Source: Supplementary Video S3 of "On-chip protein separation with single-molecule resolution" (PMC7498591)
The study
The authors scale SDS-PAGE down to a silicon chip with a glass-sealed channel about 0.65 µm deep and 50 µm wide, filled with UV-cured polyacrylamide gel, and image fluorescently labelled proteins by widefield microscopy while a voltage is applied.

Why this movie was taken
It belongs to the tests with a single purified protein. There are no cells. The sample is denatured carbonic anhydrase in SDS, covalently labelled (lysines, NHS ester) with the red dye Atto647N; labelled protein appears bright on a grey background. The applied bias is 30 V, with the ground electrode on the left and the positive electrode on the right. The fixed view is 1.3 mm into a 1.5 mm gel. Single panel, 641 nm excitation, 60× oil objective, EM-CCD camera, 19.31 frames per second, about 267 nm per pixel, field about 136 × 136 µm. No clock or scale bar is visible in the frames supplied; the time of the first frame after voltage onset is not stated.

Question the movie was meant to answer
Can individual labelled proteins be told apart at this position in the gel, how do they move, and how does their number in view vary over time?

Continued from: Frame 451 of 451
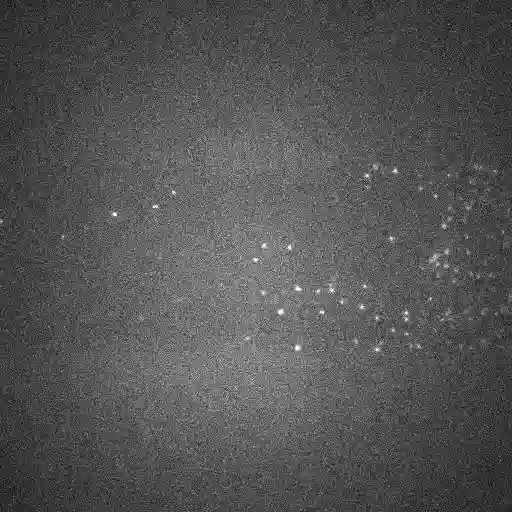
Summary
The gel carries SDS-unfolded carbonic anhydrase toward the positive electrode. Bound detergent makes the chains negative, so the field pulls them while the polymer mesh slows and jostles them. Times count from the first frame, not from voltage onset. At 0 s only a few forerunners are present. The main band arrives by about 3 s, and detectable proteins reach about 220 by 5.4 s. They peak near 350 from about 9 to 11.5 s, when arrivals roughly balance exits. The entry side is already thinning by about 10.5 s; about 290 remain at 14 s, 190 at 18 s and 90 at 23.3 s, when the movie ends before the view has emptied. The drift is not constant. It falls along the channel and over time: about 13 µm/s near the entry at the start, 10 in mid-view at the plateau and 6 on the exit side at the end. Crowded patches mostly reopen into spots, and nothing clearly sticks.

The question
The movie answers this well, with limits. Separate labelled proteins are clearly distinguishable in the sparse forerunners (frame 1) and tail (frames 273–451). At the plateau (frames 177–226) many are resolved, but neighbours merge and weak light hides some, so counts are minimum estimates, perhaps a quarter low. No frame proves that each spot is one molecule. All tracked proteins move toward the positive electrode, equally fast across the channel's width but more slowly further along and later. Around this shared drift single chains wander with a diffusion coefficient of about 1–1.7 µm²/s, enough to explain most of the spread in short-term speeds. The number in the whole view rises, plateaus and falls more slowly (frames 1, 191, 273, 451). Near mid-view, though, the band passes almost symmetrically, taking about 10.5 s at half its height, close to a bell shape. Its width is then roughly 100 µm, more than diffusion over a transit of about two minutes would give (about 40 µm), so injection spread or release at the gel entrance probably contributes.

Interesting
1. The slowing is the main surprise. Chains followed for about 4 s drop from a median of 10.5 to 8.2 µm/s, and the pace at a fixed position also declines (fairly sure). Sideways wandering falls roughly in proportion to the drift, across both position and time. That is what higher drag in the mesh would do; a weaker field alone should leave diffusion unchanged, unless much of the wandering is itself caused by the drift. Later arrival of less mobile chains could add to the decline over time, but not to the fall along the channel. Recording the current, filming fixed beads or dye, and mapping several positions and runs would separate these causes.

2. I find little sign of lasting differences between molecules. A chain that is fast for one second is hardly more likely to be fast in the next, once position and time are allowed for, so any persistent spread is probably below about 0.6 µm/s. Even the compact patches move close to the local pace, so crowding is likelier than aggregates (moderate confidence). Diluted samples and two-dye coincidence would test this.

3. Spot brightness varies even among separated chains. This could reflect different numbers of labelled lysines, unresolved pairs or uneven light (variation fairly sure, cause unsure). Brighter chains were neither faster nor slower, so dye load has no obvious effect on mobility here. Flat-field correction, bleaching-step counts and single-site labelling would help.

